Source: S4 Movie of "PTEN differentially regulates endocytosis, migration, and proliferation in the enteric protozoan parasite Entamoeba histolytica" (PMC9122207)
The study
The authors characterise EhPTEN1, one of six possible PTEN proteins of this parasitic amoeba. PTEN enzymes remove a phosphate from the membrane lipid PtdIns(3,4,5)P3. They film tagged EhPTEN1 in living trophozoites and test what changing its level does to uptake, movement and growth.

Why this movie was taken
It is part of the description of where EhPTEN1 is during phagocytosis, which the authors define as taking in a target with a single bite. Trophozoites expressing EhPTEN1 with GFP at its amino terminus (green) were co-cultured with pre-killed Chinese hamster ovary (CHO) cells stained with CellTracker Orange (shown red). GFP level varies from one amoeba to another. Live confocal imaging (Zeiss LSM780, 63x oil objective) in a glass-bottom dish; single panel with both colours overlaid; 20 frames. Scale bar 10 µm. The frame interval is not stated and no clock is printed. A separate movie shows amoebae expressing GFP alone.

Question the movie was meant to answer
Where in the amoeba is GFP-EhPTEN1 while a killed CHO cell is being taken up, and does its distribution change over time?

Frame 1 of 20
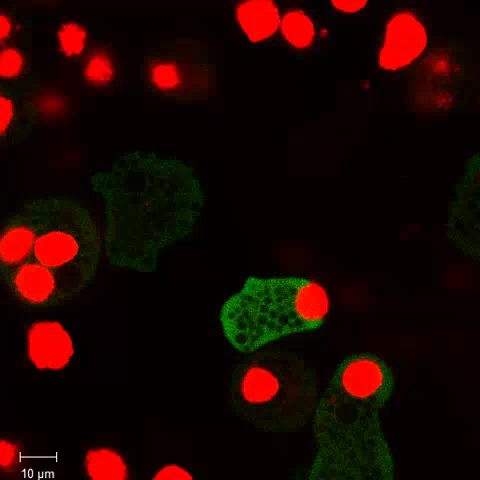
Entamoeba trophozoites are hunting and swallowing killed CHO cells, and this movie asks where a lipid phosphatase sits during that act. In phagocytes generally, target contact triggers local PtdIns(3,4,5)P3 production, which helps actin push a membrane cup around the prey; PTEN enzymes remove that lipid's 3-phosphate, so their position could shape where and how long the signal lasts. GFP-EhPTEN1 reports the protein, not the lipid or its enzymatic activity.

The brightest amoeba already has a CHO cell seated in one end. Its cytoplasm flanks the prey on both sides, but no GFP layer is resolved over the outer face, so the cup is probably still open in this optical plane. EhPTEN1 fills the cytoplasm and is excluded from the many round vacuoles; it looks somewhat stronger in the vacuole-poor cortex and in the arm along one side of the prey. Because vacuoles lower the signal inside, this is not yet proof of recruitment to the cup.

A dimmer neighbour surrounds its prey completely in this plane, with more GFP signal around it than in the trailing body, suggesting local enrichment or simply thicker, vacuole-free cytoplasm. Another weakly expressing amoeba appears to hold three CHO cells, so feeding was well under way before filming.

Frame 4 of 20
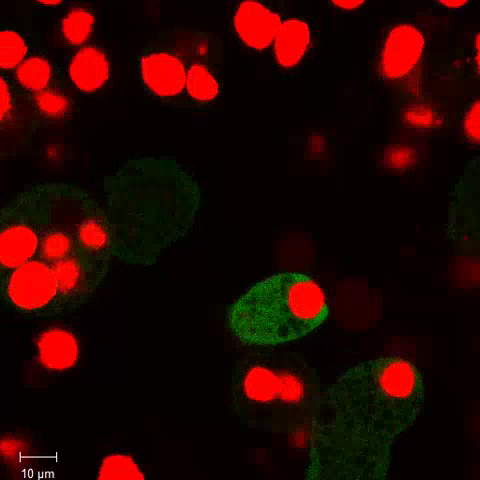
The brightest amoeba is probably wrapping its CHO cell more fully. Early in the interval the prey dims and shrinks in this plane while GFP-EhPTEN1 signal overlies it, suggesting that cytoplasm already covers part of it above or below. GFP-EhPTEN1 cytoplasm then reaches beyond one side of the prey, including part of the outer face that looked bare before. The arm on that side is about a quarter brighter than the brightest cytoplasm or cortex elsewhere in the same plane, so EhPTEN1 may be gathering there; yet it only equals the vacuole-free rear cortex seen at the start, so lack of vacuoles could explain it. Closure is unproven, and the cell's rounder outline may be partly a different section: a focus shift just before this frame also blurred out most vacuoles and brought other CHO cells into view.

The dimmer neighbour pushed its prey-bearing front sideways, mostly early in the interval, and its neck widened as cytoplasm presumably streamed forward. Its EhPTEN1 now looks nearly even between front and body, so the stronger signal around its prey was either transient or a matter of local thickness and focal plane.

The heavily fed amoeba shows five labelled bodies rather than three; the additions appeared with the focus change, so they were probably swallowed earlier.

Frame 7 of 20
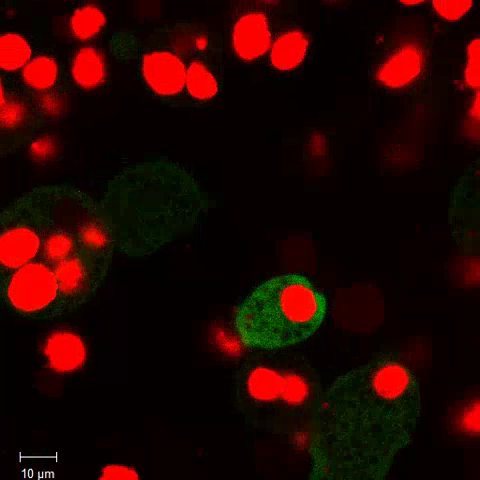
The brightest amoeba is now close to sealing its bite. Its CHO cell has moved inward by about 2 µm while the amoeba's front edge has barely advanced, and the rear has drawn in slightly. Over successive frames the arm on one side has extended around the prey, so a crescent of GFP-EhPTEN1 cytoplasm now covers much of the outer face. A small notch remains where this arm approaches the opposite lip, probably the last opening in this plane. Actin-driven extension and contraction could together close such a cup, though neither is labelled here.

EhPTEN1 is clearly present in the closing lip, about a quarter brighter than the brightest cytoplasm or cortex in the rest of the cell. It could therefore act there on PtdIns(3,4,5)P3, but selective recruitment remains unproven, because vacuole-free cortex was almost as bright before the focus shift. The cytoplasmic pool persists and still outlines the vacuoles.

At the amoeba's rear another CHO cell comes into view, first as a blur. The dimmer neighbour has broadened around its enclosed prey, with no lasting EhPTEN1 halo. Two unengulfed CHO cells sharpened and then vanished between frames, most likely by leaving the focal plane, since no amoeba is seen taking them.

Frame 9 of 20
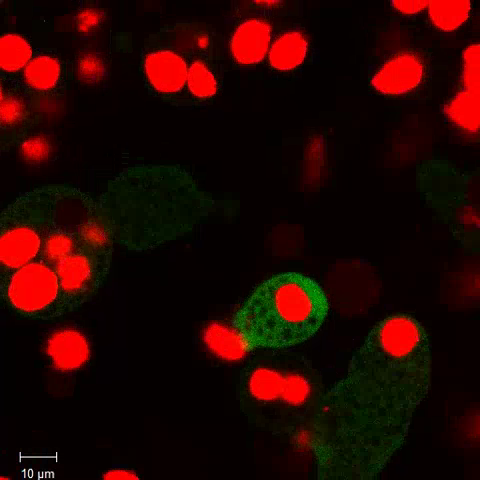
The brightest amoeba has completed its bite, at least in this plane. The lips met early in the interval: the notch disappeared, leaving unbroken GFP-EhPTEN1 cytoplasm over the prey's outer face. That layer then thickened into a broad cap as the CHO cell moved inward, as expected for a sealed phagosome leaving the surface, although an opening above or below cannot be excluded.

EhPTEN1 remains in the cap after closure, nearly twice as bright there as in typical rear cytoplasm and about a quarter brighter than the brightest rear patches. This fits gathering at the uptake site, where the enzyme could help end PtdIns(3,4,5)P3 signalling. The cap is also vacuole-free, however, and is less than a tenth brighter than the vacuole-free cortex at the start, so exclusion of organelles could account for most of it.

The second CHO cell, now sharper, touches the amoeba's tapered rear. EhPTEN1 reaches this contact, but no cup surrounds it; the signal overlap may be blur.

The dimmer neighbour surged forward, carrying its prey about 12 µm, mostly in the first step, without a strong EhPTEN1 halo. The unfed-looking amoeba begins a narrow protrusion, still faint in this plane.

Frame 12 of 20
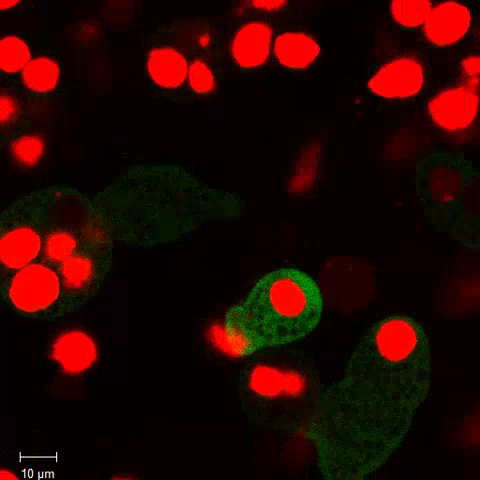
The brightest amoeba is spreading from its rear onto the second CHO cell while its first phagosome stays near the front. A rounded lobe has bulged beside the touching CHO cell, faint at first and then clear late in the interval, and EhPTEN1-containing cytoplasm overlaps the near end of that prey frame by frame. The amoeba is probably moving over or under the prey, since the overlap grows without an abrupt focus change; whether this is the start of a cup or simply crawling cannot be told. The far end remains bare, so nothing is engulfed yet.

GFP-EhPTEN1 enters the new lobe early but is dimmer there than in the cap around the first prey. Cytoplasm filling the protrusion could explain this without recruitment. The cap has neither thickened nor clearly lost EhPTEN1, so the protein persists there after closure.

The dimmer neighbour has nearly stalled, still without a halo. The unfed-looking amoeba extends its protrusion toward the brightest amoeba, with EhPTEN1 somewhat stronger at the tip, so EhPTEN1 enters protrusions without prey. At the field's edge, a weakly expressing amoeba brings in a round, faintly stained compartment with one bright fragment, possibly an older phagosome with partly digested prey, and a second, paler one behind it.

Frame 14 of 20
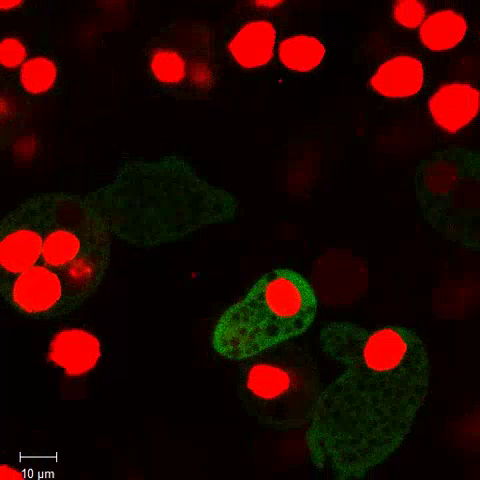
The brightest amoeba has pushed its rear lobe forward into a broad extension across the site of the second CHO cell, but this is not a resolved bite. The prey fades to a haze in the same step as a focus shift: the CHO bodies that other amoebae had shown only since the earlier focus change blur or fade too. The prey may therefore lie under or over the amoeba, or be partly engulfed out of plane.

GFP-EhPTEN1 fills the lobe, and early in the interval its vacuole-free tip is as bright as the cap around the first prey; vacuoles then become visible there, leaving a brighter rim. This fits cytoplasm streaming in ahead of organelles, and it shows that a protrusion without a resolved cup can match the cap, though local recruitment at both places remains possible. The cap itself stays bright, with a vacuole now at one edge.

The dimmer neighbour's ragged, vacuole-poor rear also carries relatively strong EhPTEN1. Late in the interval this amoeba sends out a blunt pseudopod beside its prey while its rear draws in. EhPTEN1 enters at roughly body level, so protrusion alone need not produce strong enrichment.

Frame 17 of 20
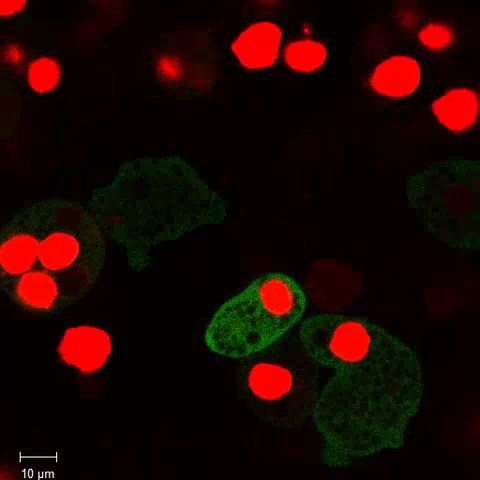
The brightest amoeba has lost the distinctive EhPTEN1 cap around its swallowed CHO cell. The change comes in the first step of the interval: vacuoles appear in the cap, its broad bright zone gives way to dimmer cytoplasm inside a thin cortical rim, and it then stays that way. Its brightest parts fall by nearly a fifth, to or below the level of the rear cytoplasm. EhPTEN1 may be leaving the uptake site after closure, but organelles mixing back into the cap could produce the same change, and focal drift continues across that step. The haze of the second CHO cell fades from the rear lobe without a phagosome appearing, so a second bite remains unsupported.

The dimmer neighbour commits to its new pseudopod, which extends quickly and then stalls beside the brightest amoeba. A large vacuole appears in it and the prey moves about 10 µm toward it as the rear draws in, suggesting forward streaming. EhPTEN1 is slightly stronger near the tip.

The unfed-looking amoeba draws in its earlier protrusion and late in the interval starts a small pseudopod on another side, its tip brighter than the body. Its prey-free protrusions thus also show locally stronger EhPTEN1. In the amoeba at the field's edge, the compartment with the bright fragment fades out, probably by leaving the plane.

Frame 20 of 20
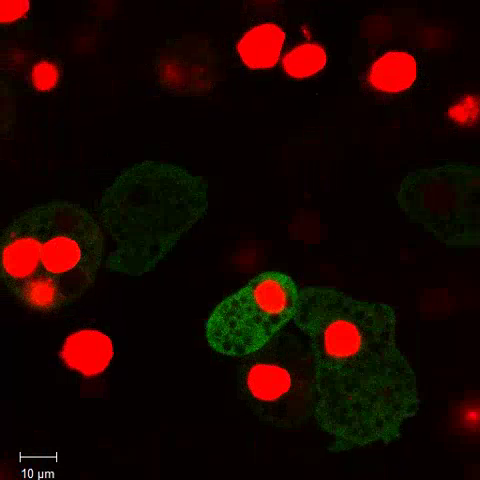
The brightest amoeba has settled after its bite, and its EhPTEN1 is now spread almost evenly through the cytoplasm. The swallowed CHO cell stays near the same end, while round vacuoles stand out throughout the rear, with GFP-EhPTEN1 between them about as bright as around the phagosome. The cap's prominence was therefore temporary, consistent with EhPTEN1 gathering during closure and dispersing afterward, although vacuole exclusion and remixing remain an alternative that fits equally well.

The dimmer neighbour changes direction: its curled pseudopod merges back into a broad front, a blunt lobe quickly pushes out beyond the prey, and the front then spreads against the brightest amoeba. EhPTEN1 and vacuoles fill it without a strong tip signal; a brighter vacuole-poor strip instead lies just behind the prey. The unfed-looking amoeba widens its small pseudopod, whose flank is about twice as bright as the typical body, as its opposite side retracts. Such patches away from any visible uptake argue against reading brightness alone as recruitment to prey.

One of three prey in the heavily fed amoeba shrinks and blurs while its other prey and a nearby free CHO cell hold their size. It is probably sinking out of the focal plane rather than being digested.

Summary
Entamoeba trophozoites engulf killed CHO cells by moving a cytoplasmic cup around them. In this species PtdIns(3,4,5)P3 has been reported in phagocytic cups and extended pseudopodia (PMC6563779) and actin lines the cup (PMC3531509); neither is labelled here. No clock is given, so times are frames. At frame 1 the brightest amoeba already holds a CHO cell in an apparently open cup. By frame 7 an arm containing GFP-EhPTEN1 covers most of the prey's outer face, leaving a small notch. By frame 8 the cup has closed in this plane, and a bright, vacuole-free cap lies outside the prey by frame 9. The cap persists through frame 14, then loses prominence in one step, at frame 15, as vacuoles appear in it; by frame 20 EhPTEN1 is similar around the phagosome and between the rear vacuoles. A rear lobe spreads over the site of a second CHO cell (frames 10 to 14), but no second phagosome appears. The dimmer neighbour carries its enclosed prey while repeatedly redirecting its front, and EhPTEN1 fills each protrusion without lasting strong enrichment. An unfed-looking amoeba also puts out EhPTEN1-containing protrusions (frames 7 to 20).

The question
The movie answers partly. GFP-EhPTEN1 is cytoplasmic throughout and excluded from vacuoles. It is present in the arms and closing lip of the cup (frames 1 to 7), is about 20 to 40% brighter in the lip and cap than in the brightest cytoplasm elsewhere in the same frames (frames 7 to 12), and is even by frames 15 to 20. Its distribution therefore changes, consistent with transient gathering at the uptake site. In the paper's GFP-only movie, signal around prey stays within about 15% of the body in three amoebae, including during uptake, so free GFP shows no comparable cap. Selective recruitment is still not shown: those GFP-only cells formed no such broad vacuole-free cap, the EhPTEN1 cap is less than a tenth brighter than the same amoeba's vacuole-free cortex at frame 1, the rear-lobe tip matches it at frame 13, and vacuole-free pseudopods brighten nearly as much with GFP alone as with GFP-EhPTEN1 in the paper's motility movies. Focus also shifts (frames 4 and 13), first contact was missed, and only one amoeba shows closure. Enzyme activity and PtdIns(3,4,5)P3 were not seen.

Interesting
First, vacuoles stay out of the cap after closure, then enter it between frames 14 and 15. A dense actin network may exclude organelles until it disassembles; actin has been found around new phagosomes in this species (PMC3531509). I am fairly sure of the pattern, less of its timing because focus was drifting, and unsure of the cause. Filming an actin reporter with a vacuole marker and an inert volume dye would test this and correct the EhPTEN1 signal.

Second, the brightest amoeba contacts another CHO cell at its rear and spreads over it without visibly ingesting it (frames 8 to 14). Recent feeding might limit a second bite, or the prey may simply have left the plane when focus shifted at frame 13. Confidence is low. Z-stacks with prey offered to fed and unfed amoebae would help.

Third, the weakly expressing amoeba at the field's edge contains two faintly stained round compartments: one with a bright fragment, seen at frames 10 to 15 and then lost, and a paler one still present at frame 20. They may be older, digesting phagosomes at different stages. Confidence is low to moderate, because focus changes too. Pulse-chase feeding with pH-sensitive and stable prey dyes would test it.

